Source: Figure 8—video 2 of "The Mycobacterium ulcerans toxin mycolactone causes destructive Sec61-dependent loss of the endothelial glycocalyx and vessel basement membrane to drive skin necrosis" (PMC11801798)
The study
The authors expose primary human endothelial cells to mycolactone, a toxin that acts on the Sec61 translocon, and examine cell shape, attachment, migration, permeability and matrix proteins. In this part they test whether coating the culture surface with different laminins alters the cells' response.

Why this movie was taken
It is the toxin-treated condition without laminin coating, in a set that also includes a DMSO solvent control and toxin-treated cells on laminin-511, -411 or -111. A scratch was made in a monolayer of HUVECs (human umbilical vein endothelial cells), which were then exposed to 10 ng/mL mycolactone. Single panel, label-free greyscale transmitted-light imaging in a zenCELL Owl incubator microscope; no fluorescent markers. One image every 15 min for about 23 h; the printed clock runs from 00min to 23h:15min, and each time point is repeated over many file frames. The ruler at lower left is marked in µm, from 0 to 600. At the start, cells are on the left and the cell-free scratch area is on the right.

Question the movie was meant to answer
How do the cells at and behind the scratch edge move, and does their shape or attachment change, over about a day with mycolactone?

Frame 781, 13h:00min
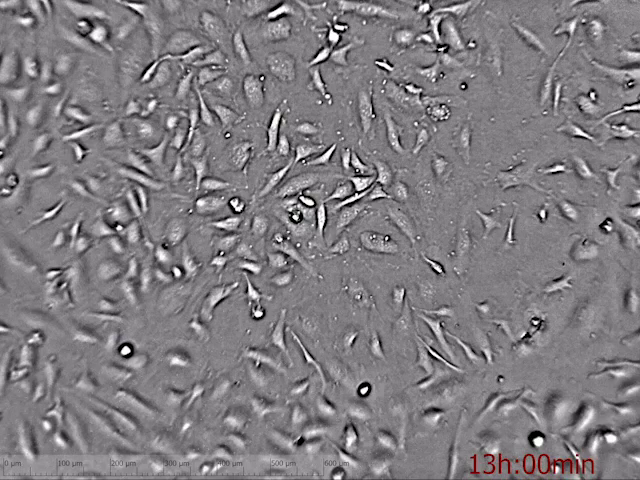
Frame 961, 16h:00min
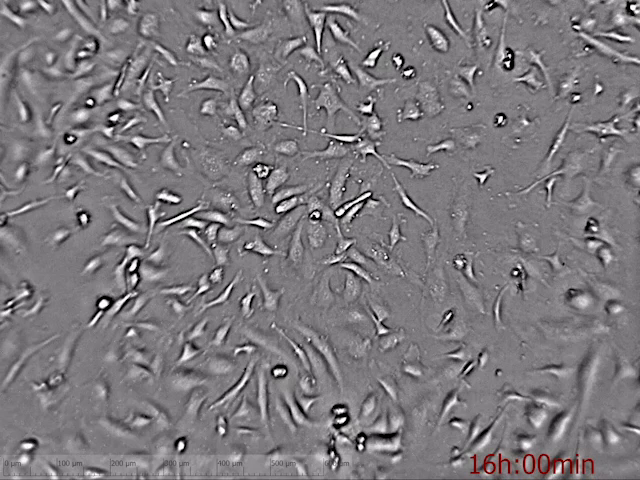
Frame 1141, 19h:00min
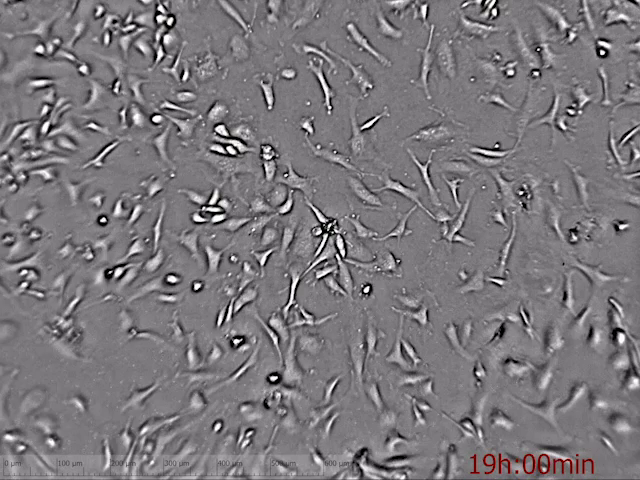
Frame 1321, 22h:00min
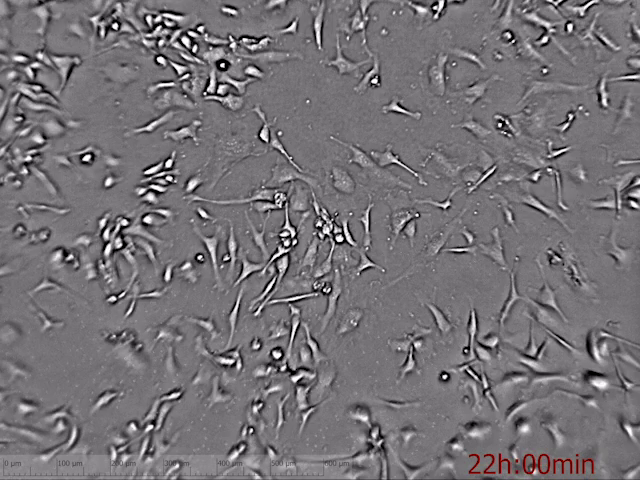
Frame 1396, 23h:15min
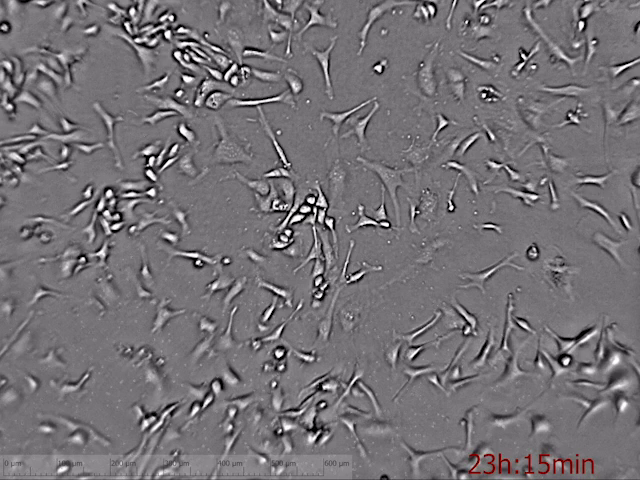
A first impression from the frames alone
The failed monolayer reorganises into clumps linked by stretched cells, like a sheet dewetting or a coarse cord network. Seen: from about 17h:15min slender cells stack side by side, separate and restack within an hour or so. Bare substrate grows between groups, and by 21-23 h long thin cells lie between the upper group and the mid-field knot. Known: endothelial cells form cords when contractility and cell-cell contact outweigh matrix anchorage. Inference: toxin loss of matrix adhesion may push a two-dimensional sheet across a wetting-to-dewetting balance, with residual contacts holding clumps despite the expected loss of VE-cadherin. This is a distinct collective state, more than simple scattering.

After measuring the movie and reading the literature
Toxin-treated vessel cells gather into loose, shifting clumps
After about 17 hours with a bacterial toxin, evenly scattered blood-vessel lining cells gathered into loose, changing clumps with growing bare patches between them; clumps were visible in 4 of 4 toxin-treated scratch wells and not in the 1 solvent control, and measured clumping rose over time in 3 of those 4.

What could not be tested comes first: nothing here labels junctions, matrix or force, no single cells were tracked, no contractility inhibitor was used, and each condition is one field. The cause of the clumping is therefore inference.

What is seen is solid. By 13-17 h the toxin-treated HUVEC have left their sheet, largely filled the scratch and become evenly scattered. Then, by 21.5-23.5 h, the bare fraction doubles, 0.17 to 0.32, at every threshold tried, and the largest bare patch triples, while bright-body peaks hardly move, 534 to 530. Variance of local density rises from 1.55 to 2.66 times the mean, or 1.34 to 2.30 after removing broad gradients; DMSO falls to 0.76. By eye, slender bright cells stack, loosen and restack over one to two hours.

Late clumps are visible in 4 of 4 other toxin movies and in 0 of 1 DMSO movie. The measured rise is narrower: main, laminin-411 and -111, but not -511, where clumping was already present and did not clearly increase (2.20 to 2.36; uncorrected it fell, 3.03 to 2.70). Bare area grew least there, in line with the paper's protective effect. Two other measures went against the reading: a first peak finder saw no clumping, and close-neighbour fraction did not separate toxin from the denser DMSO well.

'Dewetting' and 'cord network' fare worse. Rim velocities late in the movie are near zero or slightly toward the bare area, by a measure that detects gap closure. It was not tested on a true retraction and time reversal shows a bias of similar size, so slow or brief recession remains possible. The link between upper group and knot is one or two cells for about an hour, and the coarse pattern largely changes within three hours.

The simplest account is that cells losing matrix attachment shrink, elongate and stay together for a time when they meet. Random encounters are disfavoured but not excluded, because elongated cells yield several peaks.

The paper describes random migration followed by elongation and rounding, and plots coverage and detachment. Its 48 h panels for mycolactone and ipomoeassin F already show chain-like clumps around bare areas, and it and PMC8846541 report loss of VE-cadherin. What remains new is the timing and lability of clumping before detachment. A decisive test would track single cells and compare contact duration with residual cadherins or PECAM-1 blocked.

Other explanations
1) Dewetting of a coherent sheet under contractile tension: about 10%. It predicts rim cells moving away from holes. Rim velocity in main is -0.14+-0.11 (17-20 h) and -0.085+-0.042 px/15 min (20-23 h), negative meaning toward bare area; -411 -0.012+-0.085. The measure finds gap closure (DMSO -1.07, main 1-5 h -0.88) and a 4 px shift is recovered as 4.00. But no true retraction was available as a positive control, and time-reversed late movie also gives negative values (-0.19, -0.20), so there is a bias comparable to the signal: slow or brief recession is not excluded. The contractility test (blebbistatin or ROCK inhibitor) cannot be run here. In main, density was at its most even at 13-17 h, so it is not a direct sheet-to-clump step. 2) Random encounters of independent crawlers: about 15%. Hard-core randomness gives lower variance than seen but several peaks per elongated cell inflate the index, the stamp null (0.47) was near jamming, and no tracking or density-matched simulation with real cell shapes was achieved. The rise at constant peaks argues against it. 3) Selective detachment opening holes: about 10%; rounded cells are seen and division could offset loss. 4) Focus or display artefact: <3%; thick-texture fraction roughly steady (0.152->0.138), other wells agree.

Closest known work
Nearest opened: PMC11801798, the source: same experiment; it pictures a clumped end state at 48 h and plots coverage, but I found no naming or measurement of clumping. PMC8846541 (opened, passages only): HDMEC with 10 ng/mL mycolactone elongate from 8 h, permeability rises, VE-cadherin, TIE-1, TIE-2, JAM-C fall; the passages read do not measure clumping. What is left as new: only timing and a measure, i.e. that clumping in HUVEC begins about 18-19 h, after an evenly scattered phase, and is labile. PMC4133044 (abstract only): endothelial networks modelled from cell-matrix feedback; no toxin. PMC2636874 (abstract only): alphaV integrin antagonist disrupts HUVEC VE-cadherin junctions. PMC9980099 (not opened): preprint of the source. Searches found no cell-sheet dewetting paper; that idea is known from memory only.

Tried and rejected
First peak finder (10 px spacing, local texture): no clumping (0.4-0.8); it cannot separate packed cells and missed clumps obvious by eye, so a bright-body finder checked on overlays replaced it. Because the finder was changed after a null result, the clumping index is less independent than the bare-area measure. Close-neighbour fraction did not separate toxin from DMSO. Pattern persistence did not show stable clumps. Uncorrected clumping fell in -511 (3.03->2.70). Stamp-placement null was near jamming and used small cells: weak support only. Rim-velocity test has a bias shown by time reversal. That clumps gather beside flat granular cells is an impression, not counted. The -411 movie has one off image at about 1.75 h, outside the window.

